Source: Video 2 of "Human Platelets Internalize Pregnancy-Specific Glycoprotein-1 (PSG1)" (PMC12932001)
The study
PSG1 is a protein secreted by the placenta into the mother's blood. The authors add fluorescently labelled recombinant PSG1 to non-permeabilised human platelets, and image them by high-resolution confocal microscopy (60x oil objective, with image restoration). Platelets adhere to serum albumin or to fibrinogen; the surface used in this movie is not stated.

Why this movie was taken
It is captioned as following labelled PSG1 with platelets over time. A companion movie steps through Z heights instead; the frames seen do not rule out that this file is, or includes, such a Z series, so changes should not be assumed to be changes in time. Left: GPIbα (CD42b) antibody, Alexa Fluor 405, blue, the platelet marker. Middle: PSG1-Alexa Fluor 647, shown in green. Right: merge. No clock is visible in the frames seen and the frame interval is not given. Scale bar 3 µm.

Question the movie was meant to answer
Where is the labelled PSG1 signal relative to the platelet marker, and does this change during the recording?

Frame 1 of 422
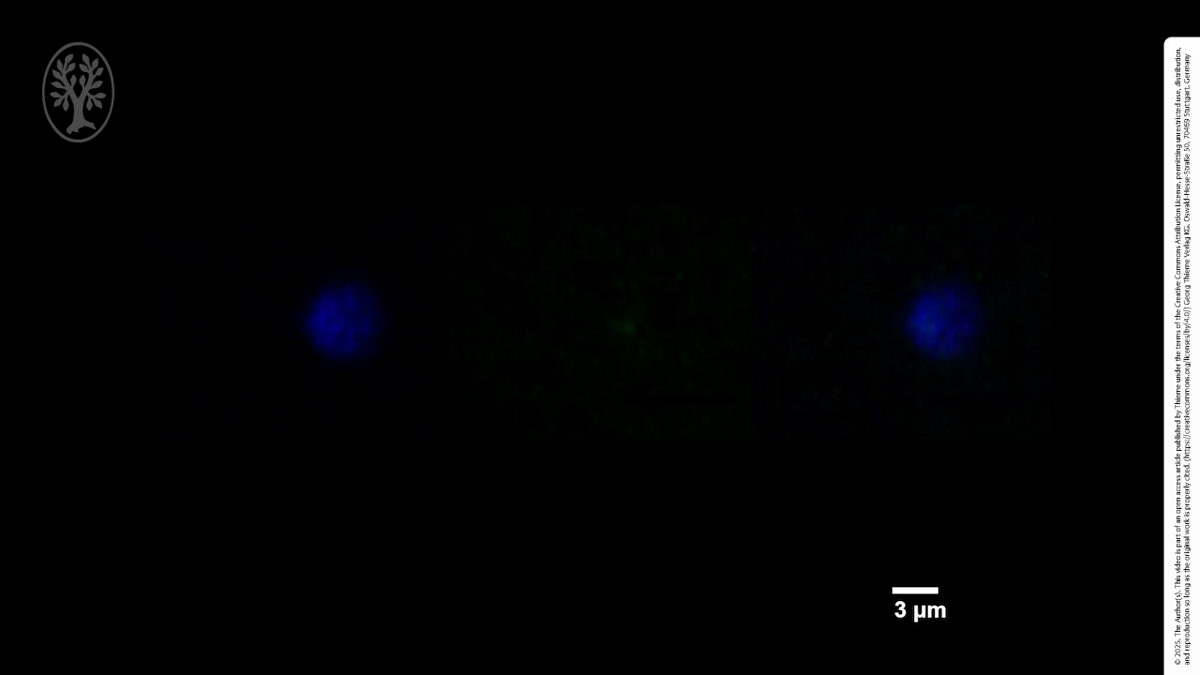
A single human platelet carries GPIbα across its surface, where this subunit of the GPIb-IX-V complex normally catches von Willebrand factor so that platelets can stick to damaged vessel walls. Platelets have no nucleus. Their plasma membrane folds inward as the open canalicular system, so a protein added from outside can reach deep membrane without crossing it. PSG1 is secreted by the placenta into maternal blood, so it meets platelets from outside; earlier work reported that PSG1 binds the fibrinogen receptor, integrin αIIbβ3. The experiment asks where added PSG1 settles on an unpermeabilised cell.

Here the platelet is compact and roughly round, about 5 µm across including blur, with no visible filopodia or broad lamella, so there is no clear sign of full spreading. The GPIbα antibody gives a mottled disc rather than a thin ring, as expected if this plane grazes the membrane, though clustered receptor or out-of-focus light could look similar. PSG1 is barely above background: one weak focus lies within the platelet's outline, off centre, and gives a slightly paler patch in the merge. That overlap cannot yet separate surface binding from uptake, or sparse PSG1 from an optical plane that misses most of it.

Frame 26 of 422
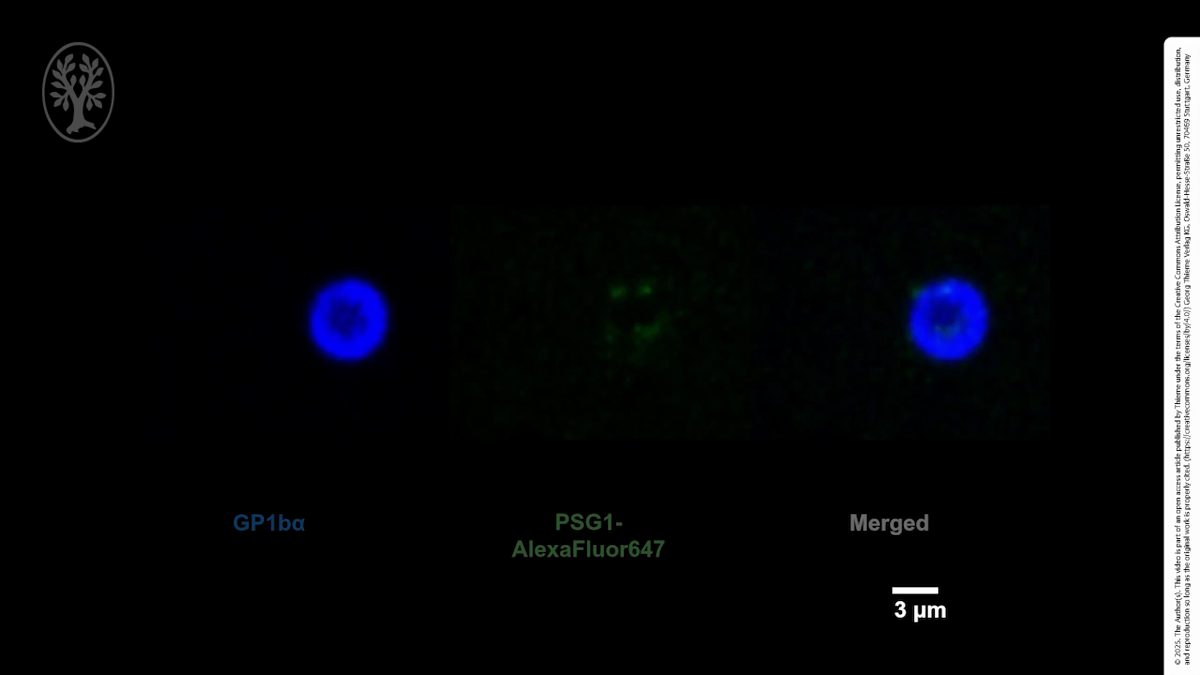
The platelet now shows the pattern expected of a cell cut through its middle: GPIbα, a surface receptor, forms a closed ring around a dimmer core, where the first frame gave a mottled disc. This supports the earlier idea that the first plane grazed the membrane. The disc brightens, dims and turns mottled again, then becomes a ring while the outline stays round and nearly the same size. Receptor redistribution would hardly reverse like that, so a shifting focal plane is the likelier cause, either stepped through Z or drifting.

PSG1 appears as several small foci instead of one, none forming a continuous coat. Some sit at the platelet's outer edge, one overlaps the ring, and another lies near the ring's inner border. The outer foci fit surface binding. The inner one could be in the open canalicular system, in a vesicle, or on membrane just above or below the plane. The extra foci therefore do not show that PSG1 is accumulating or being taken up.

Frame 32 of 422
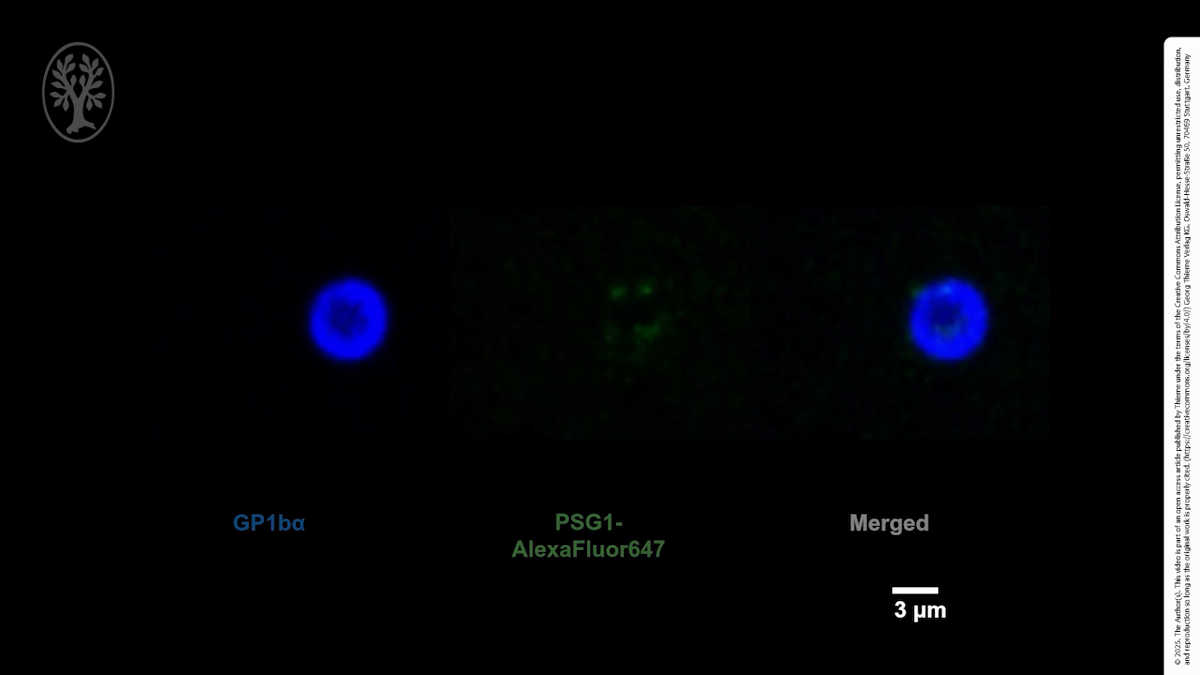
The platelet and its PSG1 do not visibly change over this interval. GPIbα keeps the same closed ring around a dim core, and the PSG1 foci hold their places at the outer edge, on the ring and near its inner border. Even the faint background speckle looks the same, so this is probably one acquired image held over several video frames. The stillness therefore cannot show that PSG1 is stably anchored, because neither diffusion along the membrane nor uptake could appear in a repeated image. The position of the inner focus, on membrane folded inward, in a vesicle or out of plane, remains unresolved.

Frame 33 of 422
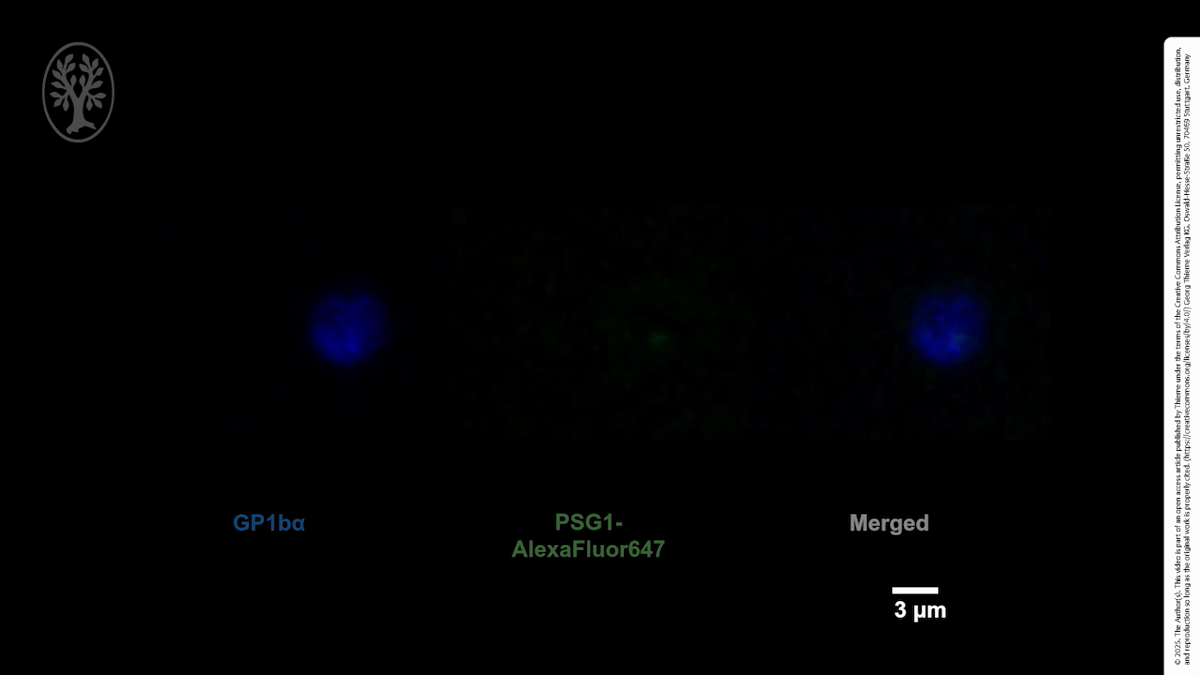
The platelet switches in a single video frame from a bright GPIbα ring to a dim, mottled disc, much like the first frame, most likely because the focal plane has jumped. The sequence has not restarted, because this is a new image: the cell lies about 0.8 µm from where it was and the background speckle does not repeat. A whole-cell rearrangement is unlikely: GPIbα is tethered to the actin cytoskeleton through filamin, and the outline stays round without filopodia. The mottled disc again fits a plane grazing the membrane above or below the cell's middle.

PSG1 changes at the same step, from several foci to one weak focus inside the outline, so the missing foci are probably out of plane rather than released or taken up. The remaining focus lies close to where the inner focus was relative to the cell. If they are the same patch, PSG1 may sit on the platelet's upper or lower surface membrane, although the open canalicular system or a vesicle just beneath that membrane remains possible.

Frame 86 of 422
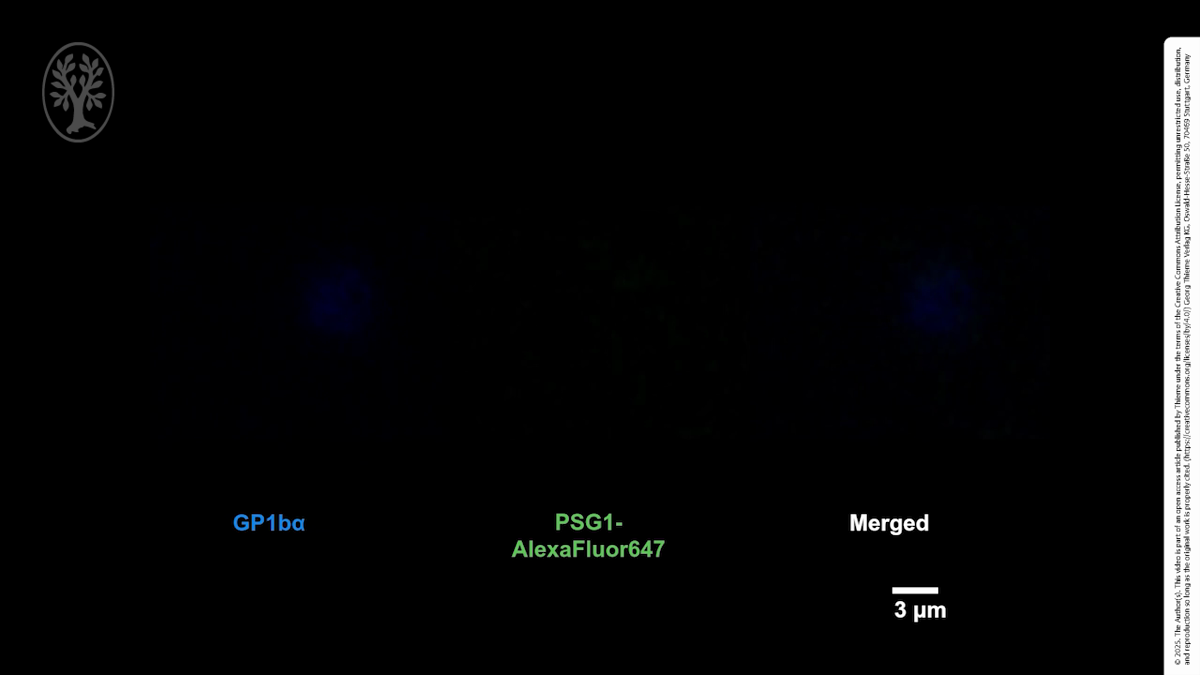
The platelet is probably leaving the focal plane, partly by moving. Its GPIbα signal stays a bright mottled disc at first, then dims to a faint haze with no clear edge. Photobleaching could contribute, but alone it should dim the disc without blurring its outline. Receptor shedding by ADAM17 is known in platelets, but would not readily explain PSG1 fading as well. The faint PSG1 speckle far from the cell also falls to nearly nothing, so part of the loss affects the whole field, as when the plane leaves the labelled fluid or the display scaling changes.

The cell also wanders sideways, back and forth, over a range of 2–3 µm, while its mottling rearranges. This weakens the earlier picture of simple Z stepping: a loosely attached platelet that rocks or rotates, or stage drift with refocusing, would fit too.

PSG1 remains sparse, first as a short streak near the cell's centre, then a focus near one edge, then almost nothing. Because foci cannot be followed from plane to plane, this shows neither movement along the membrane nor uptake, and the final loss need not mean release.

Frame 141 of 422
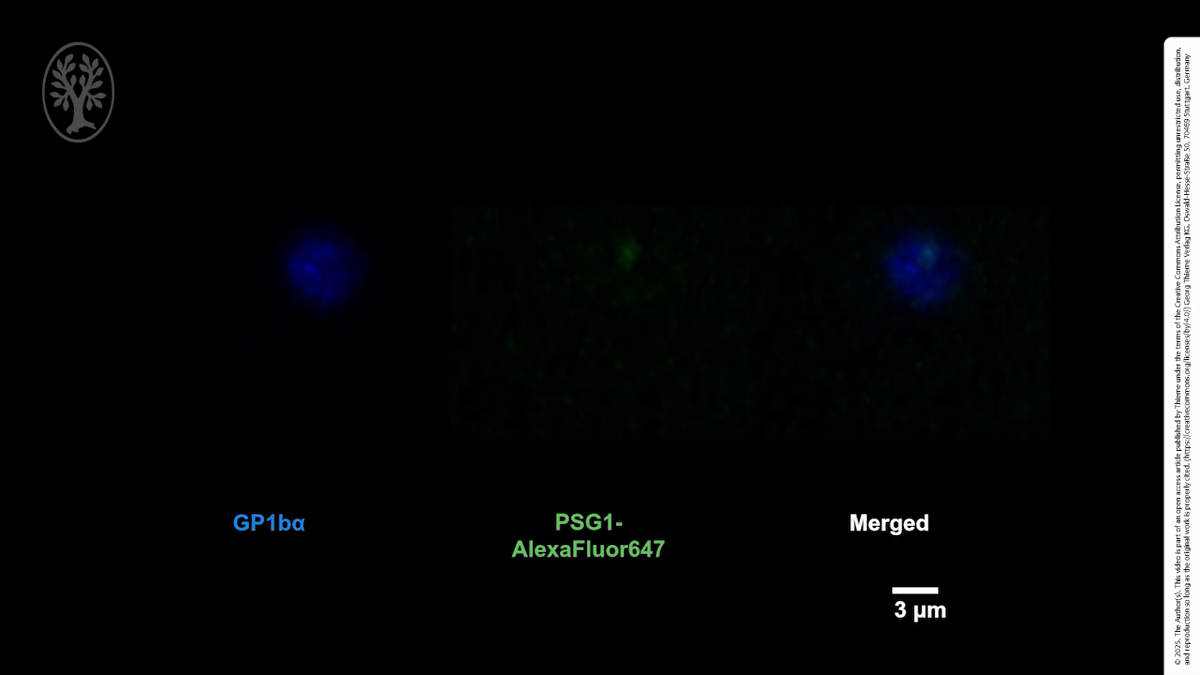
The platelet comes back into view with its GPIbα and PSG1 signals, so the earlier fading was probably not receptor shedding or PSG1 release. GPIbα falls to a barely detectable haze, then returns as a bright, mottled disc about 5 µm across, still round and without filopodia, about 2–3 µm from where it faded. A return to the focal plane would explain this. The faint PSG1 speckle far from the cell comes back at the same step. A plane returning to the labelled fluid would do that, but so would a change in display scaling, and bleaching during the dim stretch cannot be excluded.

PSG1 returns as a short streak just inside one edge with fainter patches across the cell, then appears as one off-centre focus overlapping the GPIbα disc. It remains patchy, unlike the more widespread GPIbα, so PSG1 probably binds or collects at limited sites. Because the platelet also shifts position, the new pattern could reflect rotation or another plane; the focus could lie on surface membrane, in the open canalicular system or in a vesicle.

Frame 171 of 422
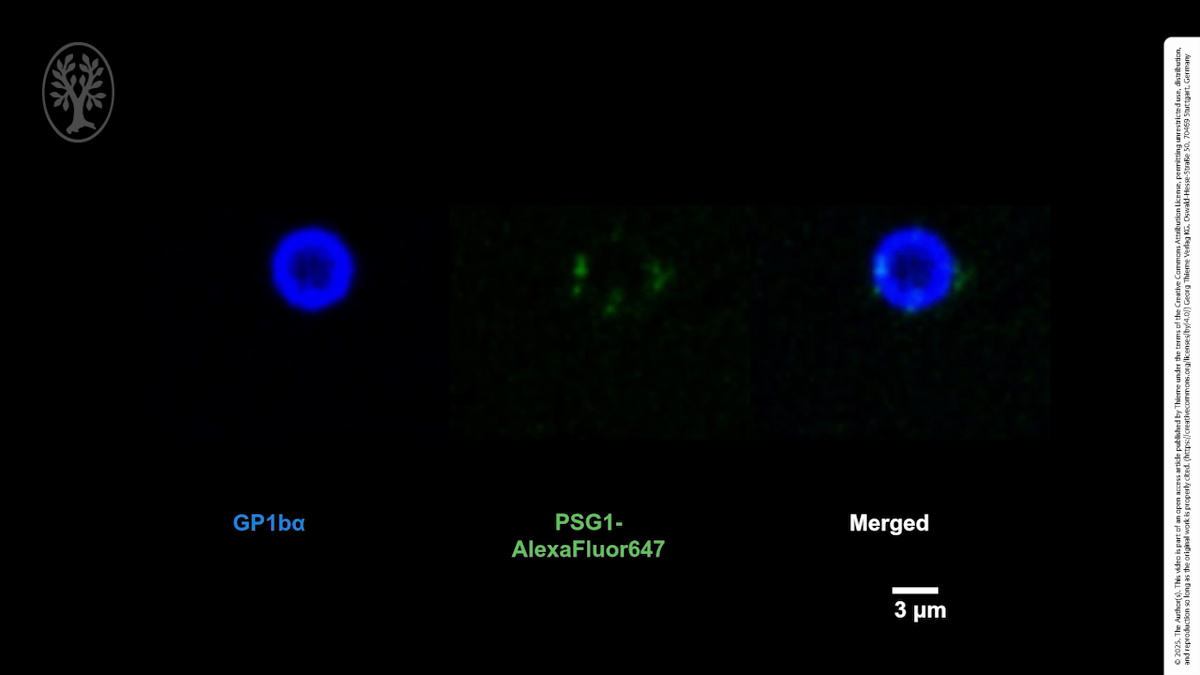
The platelet is now sectioned close to its middle, and PSG1 follows the cell's edge just as a surface-bound protein should. While GPIbα still forms a mottled disc, PSG1 foci lie scattered across the cell. When the GPIbα ring first appears, one PSG1 focus still overlaps its dim core; as the ring sharpens, the inner foci fade and the rest lie around the rim, leaving the core nearly empty. One change of optical plane, from membrane cap to equator, would explain both, without PSG1 migrating or accumulating.

This strengthens the case for PSG1 on or close to the plasma membrane and gives no support to a large store deep in the cell, although canalicular openings or vesicles just under the surface remain possible. PSG1 still forms separate patches, probably limited or clustered binding sites.

Some foci sit slightly outside the GPIbα ring, first on one side, then on the opposite side, then on the first side again. The platelet moving between sequentially recorded channels could cause this, so it need not mean PSG1 lies beyond the membrane.

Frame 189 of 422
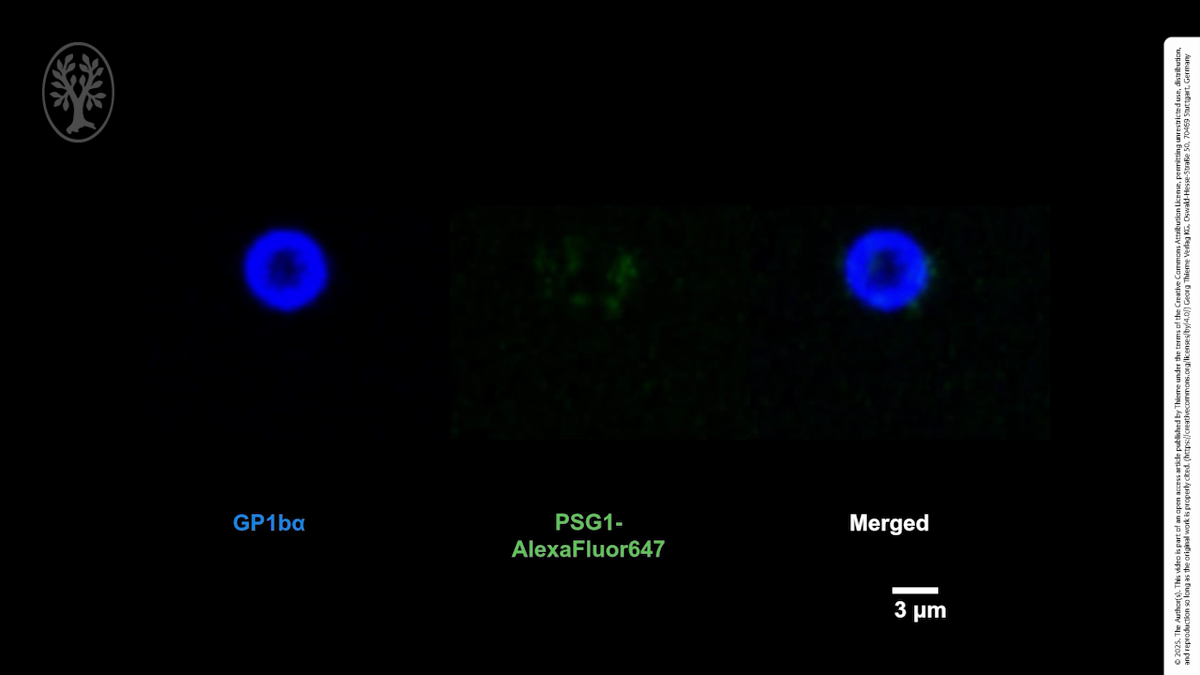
The platelet carries its PSG1 with it, which is what binding to the cell, rather than to the surface beneath it, would look like. The GPIbα ring shifts sideways by roughly 1.5–2 µm, and the PSG1 foci shift with it, still grouped around the rim with little signal in the core. Stage drift would move cell and glass-bound protein together, so this supports attachment to the platelet without proving it.

For part of the interval the foci keep a broadly similar arrangement, with a pair on one side, a brighter cluster opposite and small foci between, so PSG1 may sit in fairly stable patches. They then dim and spread while GPIbα stays bright and its dark core narrows. A plane moving slightly off the equator probably explains this; PSG1 bleaching or release remains possible. Nothing shows PSG1 moving into the core.

The foci lying outside the ring again switch sides, which fits the earlier channel-offset explanation.

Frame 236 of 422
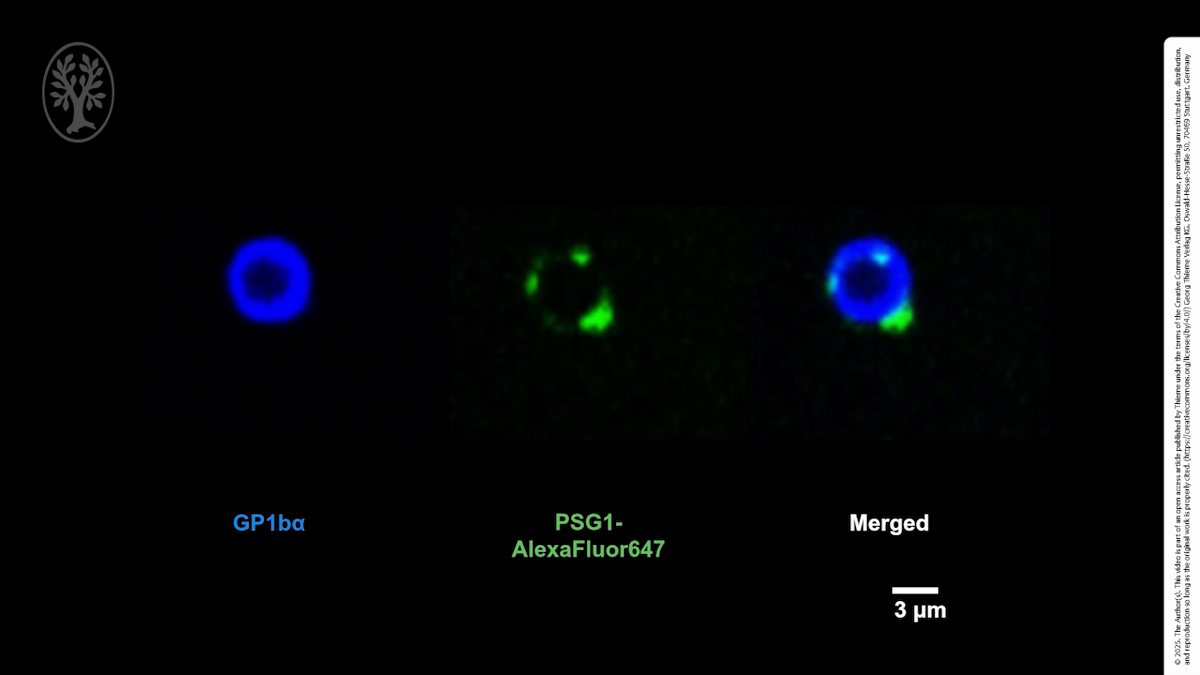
PSG1 becomes concentrated at one site on the platelet's rim, the first change here that could be real accumulation. GPIbα first dims to a mottled disc, with PSG1 reduced to weak foci, as the plane probably passes through a membrane cap. The ring then returns, and PSG1 comes back brighter than before, so bleaching or release was probably not the main cause of the earlier dimming.

With the GPIbα ring fairly steady, a streak and a neighbouring spot grow into one bright, wedge-shaped patch. Smaller foci persist elsewhere around the rim, and the core stays dark. Background speckle rises little, so display scaling alone is unlikely. More PSG1 may be binding, or PSG1-bound receptors, possibly αIIbβ3, may be clustering; a plane or rotation exposing an existing large patch would look similar.

The patch lies outside the ring, overlaps it, then projects beyond it again, while the opposite focus first shifts the same way relative to the ring. This supports channel offset over PSG1 entering and leaving the cell.

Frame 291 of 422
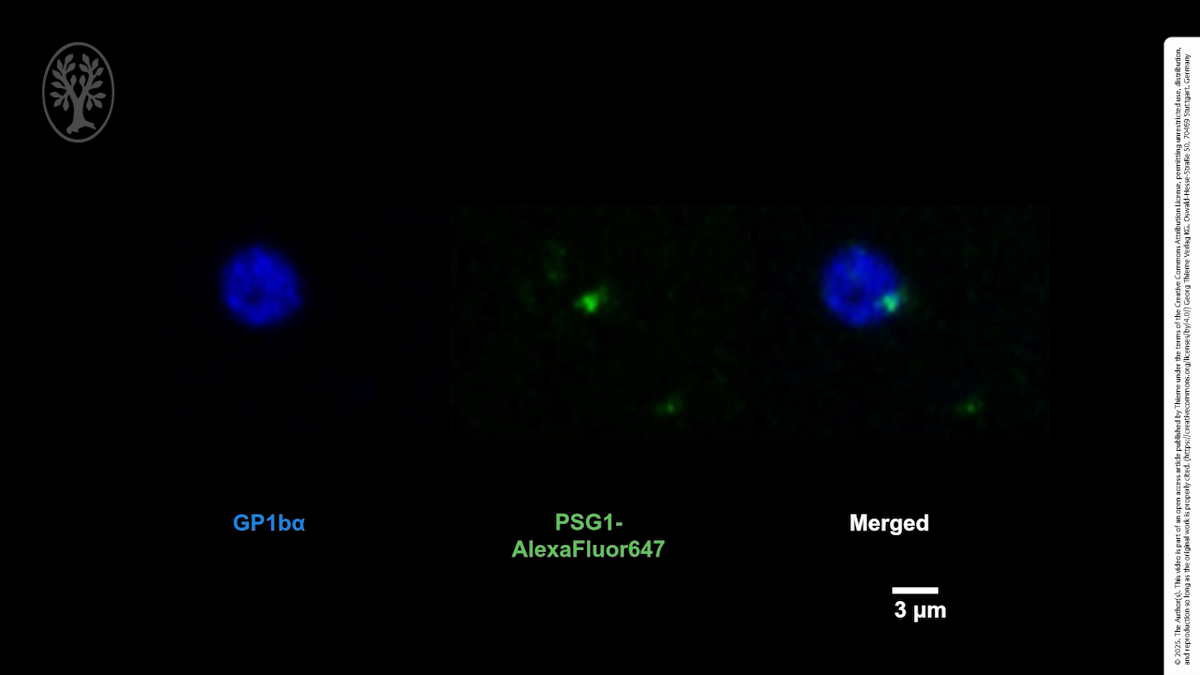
The platelet keeps its main PSG1 site on the same side of the rim, but the earlier build-up does not last. The wedge-shaped patch shrinks to a compact focus while the GPIbα ring is still closed and bright, so the accumulation suggested in my last note now looks less likely than a patch passing through the focal plane or turning with the cell. Dispersal, release or bleaching could contribute. GPIbα then fills in and dims to a mottled disc, as expected near a membrane cap, while the PSG1 site becomes a pair of spots. The site briefly fades until a focus elsewhere on the rim outshines it, then returns as a slightly broader patch. That quick return argues for focus or tilt rather than loss of the protein. Nothing shows it moving into the core.

A separate PSG1 focus appears late, about 7–9 µm from this site. A faint GPIbα haze lies within 1–2 µm of it and appears and fades along with it. The focus shifts by roughly 2 µm in a different direction from the platelet, so if it is one object, stage drift alone cannot explain it. Movement between sequentially recorded channels would also explain why its two signals do not quite overlap. It is probably a drifting platelet-derived vesicle, or an aggregate that has also caught antibody; the frames do not show it detaching from this platelet.

